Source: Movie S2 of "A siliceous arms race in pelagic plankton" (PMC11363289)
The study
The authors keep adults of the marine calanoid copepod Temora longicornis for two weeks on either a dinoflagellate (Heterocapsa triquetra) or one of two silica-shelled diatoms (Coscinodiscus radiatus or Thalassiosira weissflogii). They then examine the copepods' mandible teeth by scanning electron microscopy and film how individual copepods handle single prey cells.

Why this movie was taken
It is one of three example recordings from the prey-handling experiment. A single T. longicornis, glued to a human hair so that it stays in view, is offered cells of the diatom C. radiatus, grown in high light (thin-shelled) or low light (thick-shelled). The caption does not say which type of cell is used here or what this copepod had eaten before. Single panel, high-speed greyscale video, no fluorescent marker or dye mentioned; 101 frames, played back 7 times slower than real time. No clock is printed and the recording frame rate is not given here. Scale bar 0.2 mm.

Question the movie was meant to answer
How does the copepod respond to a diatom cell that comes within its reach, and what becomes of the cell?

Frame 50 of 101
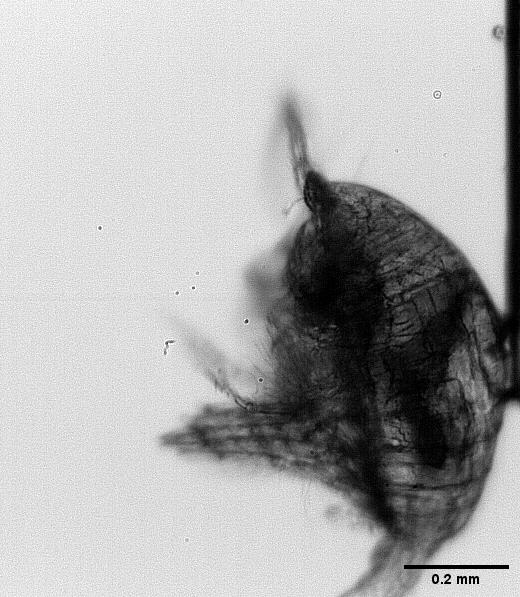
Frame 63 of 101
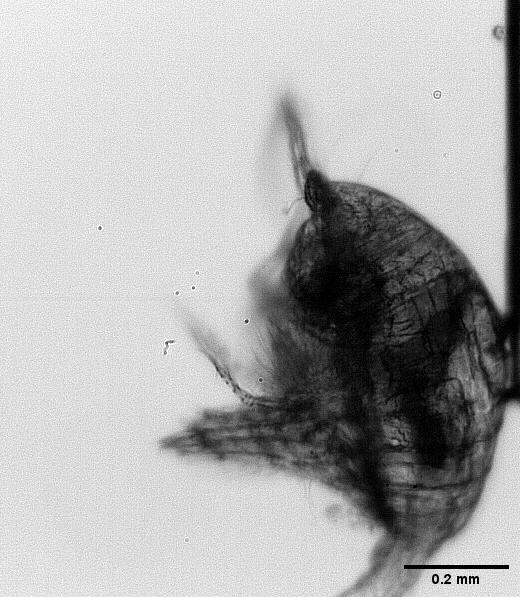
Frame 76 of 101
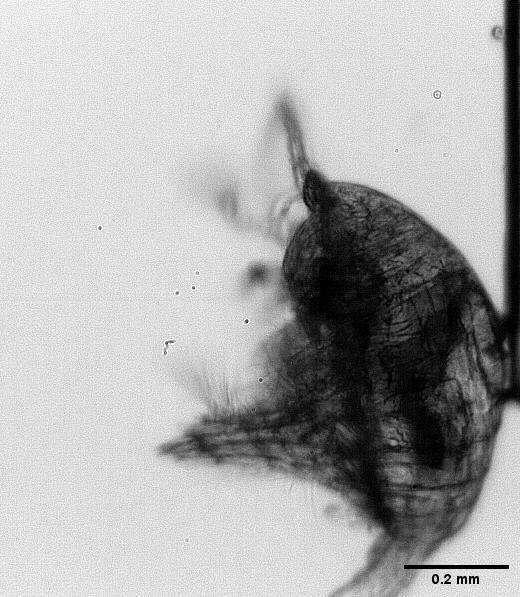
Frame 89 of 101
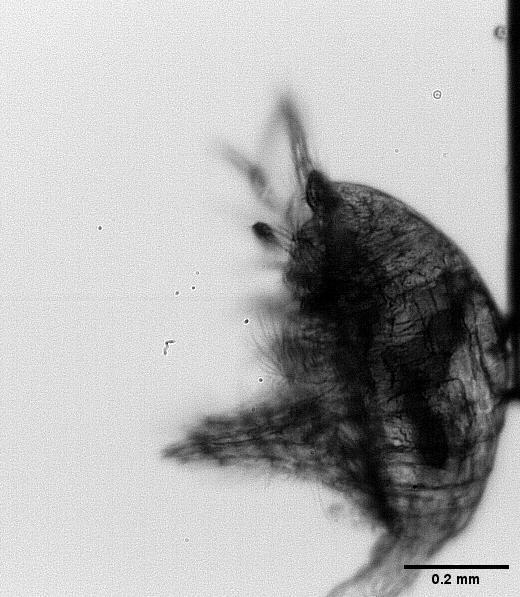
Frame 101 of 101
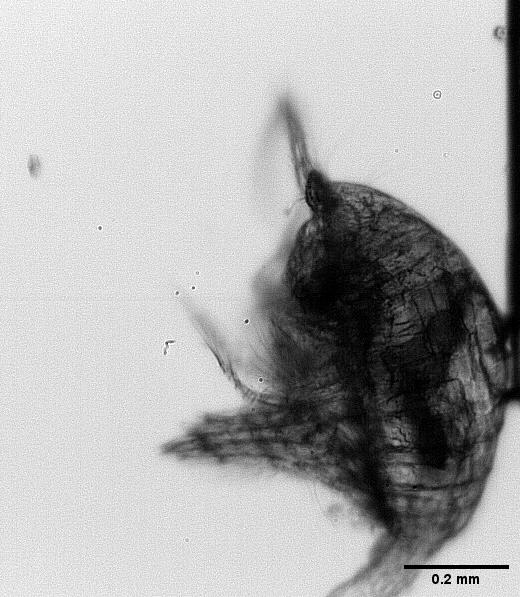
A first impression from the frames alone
Repeated antennule bends begin midway, about one per four feeding beats. Seen: the antennule shortens or almost vanishes near frames 52, 66, 79-80 and 92 (fine bristles remain at 66 and 92), roughly 13 frames apart, after staying extended from the end of the kick to frame 50. Inference: a slower rhythm switches on partway through handling and may be linked to the feeding beat at about a 1:4 ratio. It could be grooming, handling-related movement or active sensing. The first bend coincides with the speck's arrival, so a stimulus may start it. Antennule bends also occur in the companion recordings, so they do not mark the outcome.

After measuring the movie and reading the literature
Copepod repeatedly folds its feeler while feeding
While its mouthparts keep beating, one tethered copepod folds its visible feeler down four times, about every 0.13 s, and springs it back; the folds resemble brief cleaning or adjusting strokes, but their purpose is untested and they are not shown to be timed by the feeding beat.

Two tests that a functional claim needs are missing: contact between antennule and mouthparts cannot be resolved in this movie, and four bends are too few to prove a rhythm.

The bends themselves are real. The visible antennule folds almost out of sight in 4 of 4 reported events, at frames 51-53, 65-67, 78-81 and 91-93, and the only other large disturbance is the body kick near frames 6-9. After each fold it springs back past its resting length and settles over several frames. The body stays still and the mouthparts keep beating, so this is neither an escape kick nor an image fault.

The three intervals are 14.0, 13.6 and 12.3 frames. At the 100 frames per second given for Coscinodiscus recordings, that is a 30-40 ms fold about every 130 ms.

The proposed 1:4 link to the feeding beat is not established. Folds average near four beats apart (beat period 3.49 frames), but individual gaps are 4.15, 3.66 and 3.84 beats and starting phases scatter (p = 0.55). The control for this test was weak, so a loose link is not excluded. Regular spacing beats pure chance (p = 0.004), less so once each fold's own duration and recovery are allowed for (p = 0.05-0.14). The late start could be chance (about 0.10).

A particle trigger fits only 1 of 4 bends. A speck reaches the mouthparts just before the first fold; the other three have no detected arrival, and the prey cell and two other specks brought no prompt bend. Out-of-focus particles remain possible.

The companion movies agree only in part. In S1, a copepod eating a dinoflagellate, 2 of 2 events are the same deep fold. In S3, a diatom rejection, 0 of 2 events fold below half length; they are forward sweeps. Spacing there is 34 and 32 frames, so the S2 tempo is not repeated.

The best reading is brief grooming or repositioning, at about 45%. Supporting it, in 1 of 2 S1 events the antennule visibly folds down in front of the head towards the beating second antennae. Against it, no particle is seen being removed. Cause and function are inferred.

The paper does not mention the movement in its text, only figure or appendix; the viewed page of Dataset S2 shows mandibles only. Grooming events in the related Temora stylifera are already on record (PMC10336373). What is left is stroke timing in one animal: a minor case of a known kind.

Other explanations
1. Bend geared to the feeding beat at 1:4 (about 10%). Test run, came out against or uninformative. For: mean 3.88 beats over 3 intervals. Against: scattered phases; second antenna in different poses at the 4 onsets (51, 65, 78, 91); about 11 beats between the 2 bends in S1. Limit: n = 4, 3.5 frames per beat, weak control.

2. Independent slower rhythm (about 20%). For: CV 0.067 over 3 intervals, p = 0.004 against random timing. Against: p = 0.01, 0.05 and 0.14 with dead times of 4, 8 and 10 frames; other movies show 32-34 frames.

3. Response to a particle (about 10%, bend 1 only). Blob detection in open water finds a speck at 42-47, at the mouthparts by 48, before bend 1; no free particle approaches before the other 3 bends (later detections sit at the beating appendages or, at 100-101, follow the last bend). So 1 of 4 bends has a candidate. Conversely the prey cell (4-17) and two further specks (9-12, 21-28) are followed by no bend within 20 frames. Particles outside the focal plane cannot be excluded: faint defocused rings drift by. In S1 the 2 bends follow capture near frame 16 by about 40 and 75 frames with no new in-focus cell reaching the mouth.

4. Posture change or mechanical re-tensioning with no cleaning role (about 15%): fits the overshoot and return, not separable here.

5. Marker of outcome: not supported. Deep folds occur in both ingestion movies (2 of 2) and not in the one rejection movie (0 of 1), but with one recording each this cannot be tested.

6. Artefact (focus, drift, splice): excluded; outline and debris fixed, folding followed through successive frames.

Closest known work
Nearest, PMC10336373 (opened): says adult Temora stylifera show shorter grooming events with solitary diatoms than with chains, citing Mahadik et al. 2017 (J Exp Mar Biol Ecol 493:41-48, not read). Same: grooming events alongside feeding bouts in this genus. Differs: other species; the passages read do not say which appendage is groomed or how strokes are timed. What is left as new: stroke-by-stroke timing of one four-bend antennule bout in one T. longicornis.

- PMC3483301 (opened): Acartia tonsa nauplii, grooming-like movement of second antennae and mandibles after handling in 2 captures (20 and 156 ms). Differs: nauplius; antennules not described in that movement.
- PMC6882890 (opened): 34 Hz maxilliped beat in Leptodiaptomus, 30-70 Hz in copepods; no antennule folding in the passages read.
- PMC9006007 (opened): copepod handling and rejection of prey on video; no antennule or grooming passage returned.
- PMC10571817 and PMC3356345 (opened): no mention of antennule or grooming.

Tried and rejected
- Phase lock to second antenna or seta fan, at onset, centroid and end of the 4 bends: R from 0.08 to 0.49; p = 0.55 and 0.47 for the two tested. The control (PLV 0.31) shows the test is weak.
- Tempo change at bend onset: the two traces disagree in sign.
- Late onset as a switch: chance probability 0.10.
- Body kick as cause: none at the 4 bends.
- Particle trigger: candidate for 1 of 4 bends; the detector does find the prey cell and the specks.
- The same deep fold in every movie: fails, 0 of 2 events in S3. My first draft treated the S3 sweeps as the same movement; that is withdrawn.

